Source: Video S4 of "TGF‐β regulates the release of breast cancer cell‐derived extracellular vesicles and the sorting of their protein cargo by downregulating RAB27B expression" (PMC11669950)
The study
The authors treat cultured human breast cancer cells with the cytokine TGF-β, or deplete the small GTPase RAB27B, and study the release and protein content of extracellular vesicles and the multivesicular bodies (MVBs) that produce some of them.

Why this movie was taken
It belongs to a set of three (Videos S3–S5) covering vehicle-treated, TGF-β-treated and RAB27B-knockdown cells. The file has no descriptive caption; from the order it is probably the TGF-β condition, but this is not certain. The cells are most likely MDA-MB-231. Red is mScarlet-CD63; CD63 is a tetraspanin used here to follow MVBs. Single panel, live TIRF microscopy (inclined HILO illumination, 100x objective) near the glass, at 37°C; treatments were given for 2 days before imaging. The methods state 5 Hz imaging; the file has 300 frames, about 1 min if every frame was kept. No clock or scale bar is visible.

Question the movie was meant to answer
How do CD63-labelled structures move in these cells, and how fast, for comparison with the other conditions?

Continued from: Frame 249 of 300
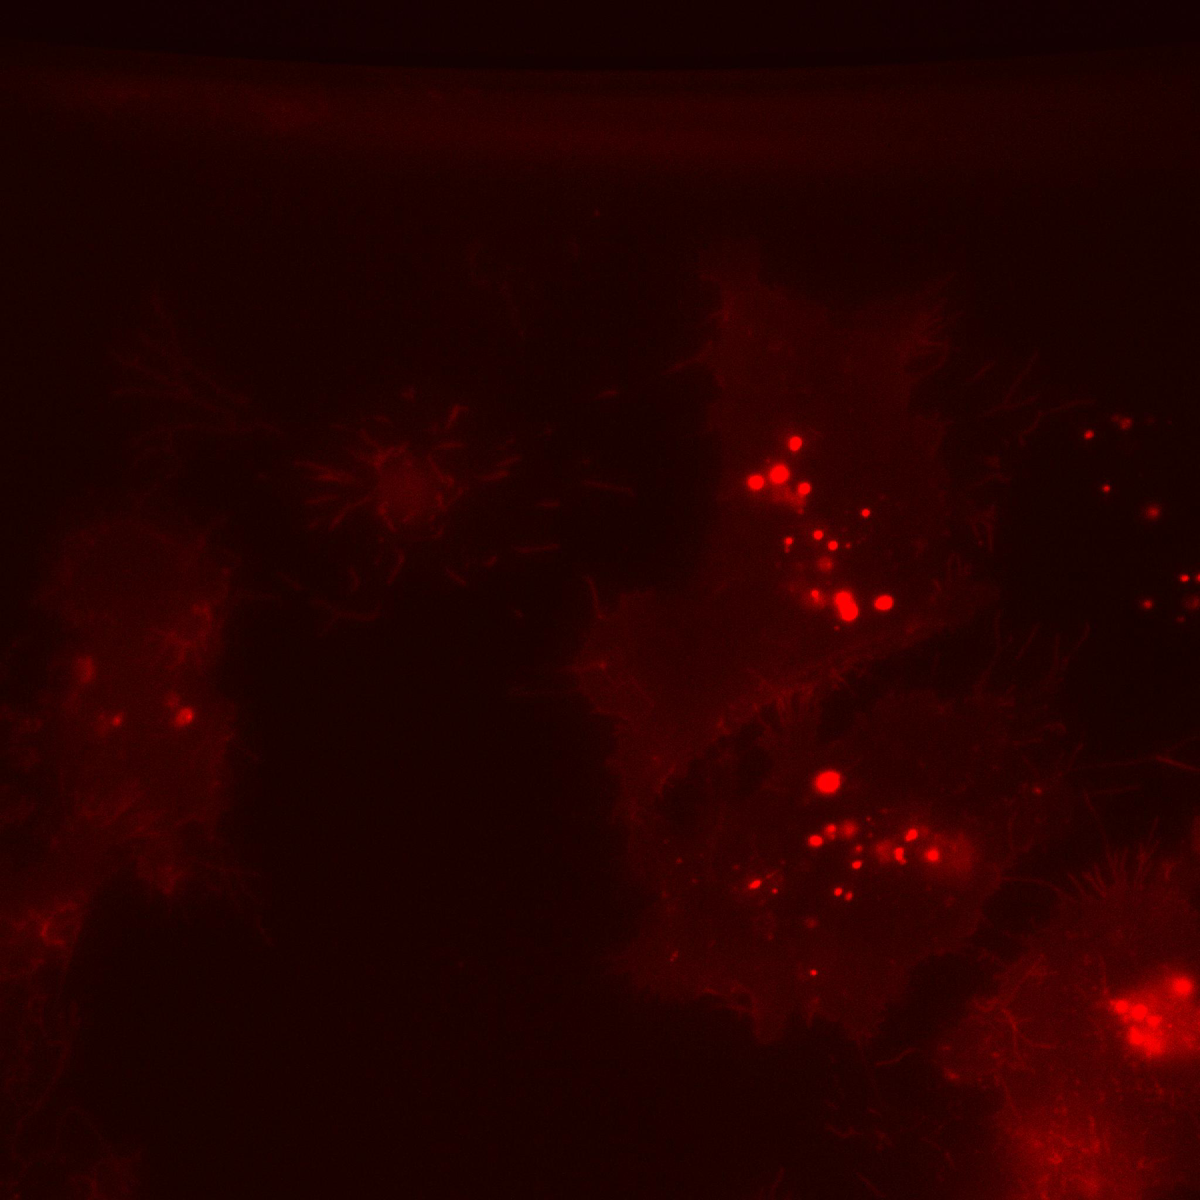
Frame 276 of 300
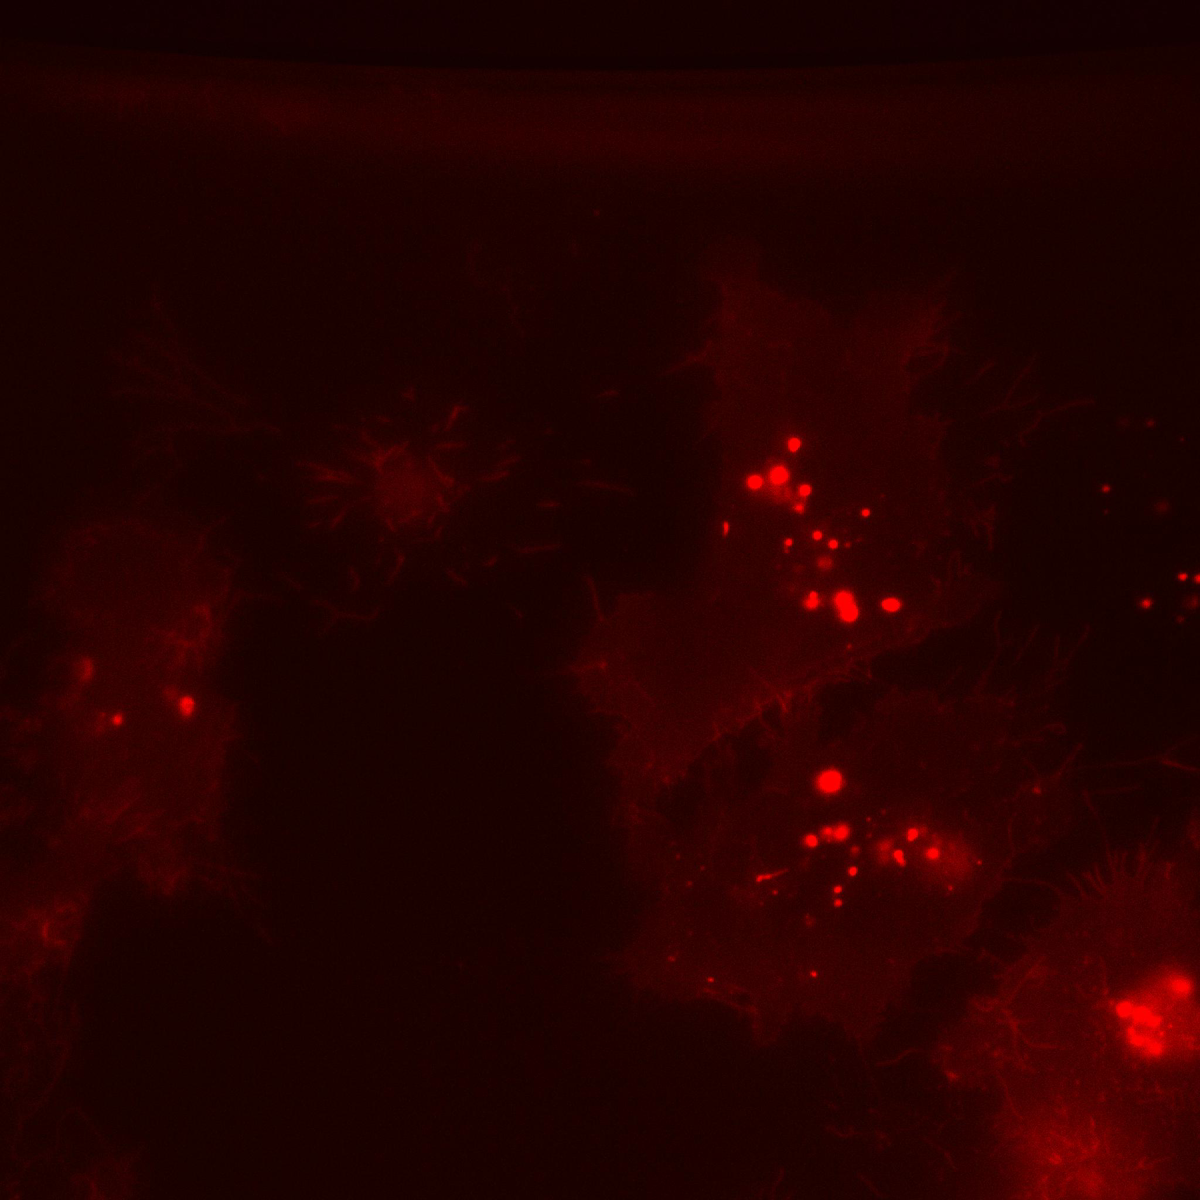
The lower central cell delivers a small CD63 carrier to its margin in the longest sustained run so far. The carrier that had left the neighbourhood of the rod group travels outward and then along the periphery, covering about three large-body diameters in roughly 3 s (at 5 Hz) with a brief slow phase, and then stops dead beside the margin for the last 2 s. Directed travel followed by arrest fits motor transport along a microtubule and capture at the cortex, though neither is labelled.

The elongated carrier draws out within the first second, stays stretched as a continuous rod, and ends as a bright outer body with a thin tail pointing inward. This strengthens the case for a tubule under motor tension. One member of the adjacent pair swings around its partner again, supporting attachment.

In the upper cell, a short rod appears at the side edge, hovers, then moves farther along it, suggesting a peripheral track. The punctum that left the joined pair's neighbour soon halts near the edge. The isolated large body reverses outward in the second half, while the joined pair holds still.

In the right-hand neighbour, several bodies fade while another stays sharp, so individual departure from the illuminated layer is likelier than a focus shift or coordinated exocytosis.

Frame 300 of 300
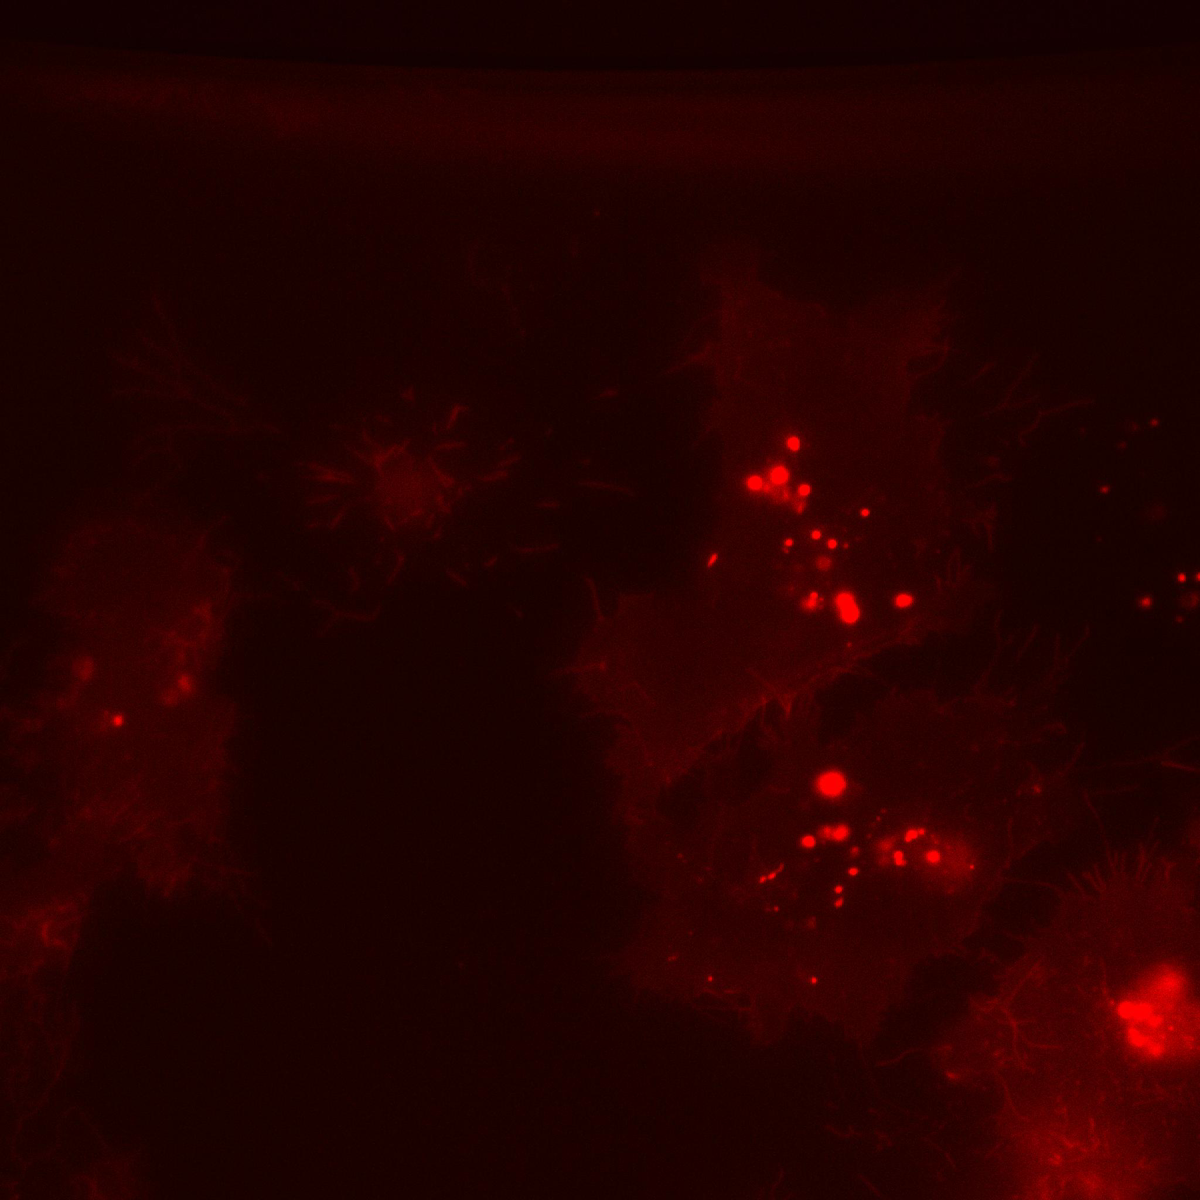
The lower central cell's elongated CD63 carrier swings over about 5 s (at 5 Hz) from lying nearly along the margin to pointing more steeply inward. Its thin tail curves smoothly from a bright outer body as it turns, which supports a flexible membrane tubule over separate vesicles. By the end it carries a few swellings along a still connected line, so it may be beading or beginning to constrict; no piece separates. Near the margin, the carrier that recently arrived stays fixed in place, consistent with cortical tethering.

In the upper cell, the short rod moves a little, pauses for about 2 s, then runs along the side edge, tilting as it goes. This pause-and-run supports motor transport on a peripheral microtubule. The isolated body creeps outward, faster near the end, beside a joined pair that barely shifts. In the far-left cell, the brightest compartment dims while moving, probably leaving the illuminated layer.

Across the recording, small carriers step, pause and occasionally dock, large bodies make short, reversible excursions, and several compartments extend and withdraw thin tubules. Without a scale or the companion conditions, neither absolute speed nor a TGF-β effect can be judged.

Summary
These breast cancer cells hold CD63 in large, probably perinuclear late endosomes (MVBs or lysosomes), in small peripheral carriers and faintly in the plasma membrane. Assuming 5 Hz, the lower central cell's largest body shifts by most of its own diameter in the first 6 s or so, then holds its place. The upper cell's joined pair pivots by nearly 50 degrees in the first 19 s, turns partly back and stays attached, while an isolated body beside it makes short, repeated reversals. Several compartments extend thin tubules: the upper cluster (from about 4 to 18 s, and again from about 30 s), and the lower cell's largest body (about 18–25 s). Small carriers step, pause and change direction. The lower cell's outermost punctum swings, moves outward, blurs near 27 s and sharpens again, and can be followed to the end. An elongated carrier leaves that cell's cluster from about 34 s and alternates between rod and beads. One small carrier runs to the margin and stops there at about 53 s. A short rod moves along the upper cell's edge in the last seconds. Many bodies fade or sharpen individually, probably by changing depth. No exocytosis is demonstrated.

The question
The movie answers partly. Large bodies make short, slow, reversible excursions (compare frames 1, 37, 147, 219 and 300). Small carriers make brief runs outward, inward or along the margin, separated by pauses (frames 117–133, 190–212, 243–266 and 276–300). The longest run takes a carrier about four large-body diameters in 4–5 s, after which it stays fixed. If the smallest spots are diffraction-limited, that is very roughly 1 µm/s, a plausible motor speed, but no scale or confirmed frame interval supports an exact value. Motors on microtubules probably drive the runs, though neither is labelled. Spot displacements over five frames are broadly similar in the companion movies, where most spots barely move and a few run. Each condition is one field with different numbers of carriers, so an effect of TGF-β or RAB27B cannot be judged.

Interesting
1. CD63 compartments repeatedly extend and withdraw thin threads. The clearest grows from the lower cell's largest body to about one body diameter in about 3 s, holds, and retracts in about 1.5 s (frames 92–124). I am confident that these are membrane tubules; similar microtubule-dependent tubules emerge from late endosomes and lysosomes in other cells (PMC10203878). The later rod (frames 178–300) is probably one too, though its origin is less clear. Labelled microtubules, and photobleaching one end, would test this.

2. The lower cell's brightest peripheral punctum disperses into a faint haze between frames 76 and 79. A dive from focus is likelier, because the haze keeps moving and fades at once, whereas CD63-pHluorin bursts at MVB fusion sites typically last far longer (PMC5839777). Release is not excluded; a pH-sensitive CD63 imaged alongside would decide.

3. A star of short CD63-bearing rods lies between the far-left and upper cells. A punctum near its centre appears by about frame 15, brightens, and fades by about frame 184, while the central rods slowly rearrange. This favours the adherent underside of a poorly spread living cell over inert retraction fibres; moderate confidence. Membrane and actin dyes, with TSPAN4 for migrasomes, could distinguish these.

4. The upper cell's large pair stays joined without visibly merging, perhaps a lasting endosome–endosome or endosome–lysosome contact. LAMP1, RAB7 and a lysosomal activity probe would test it.

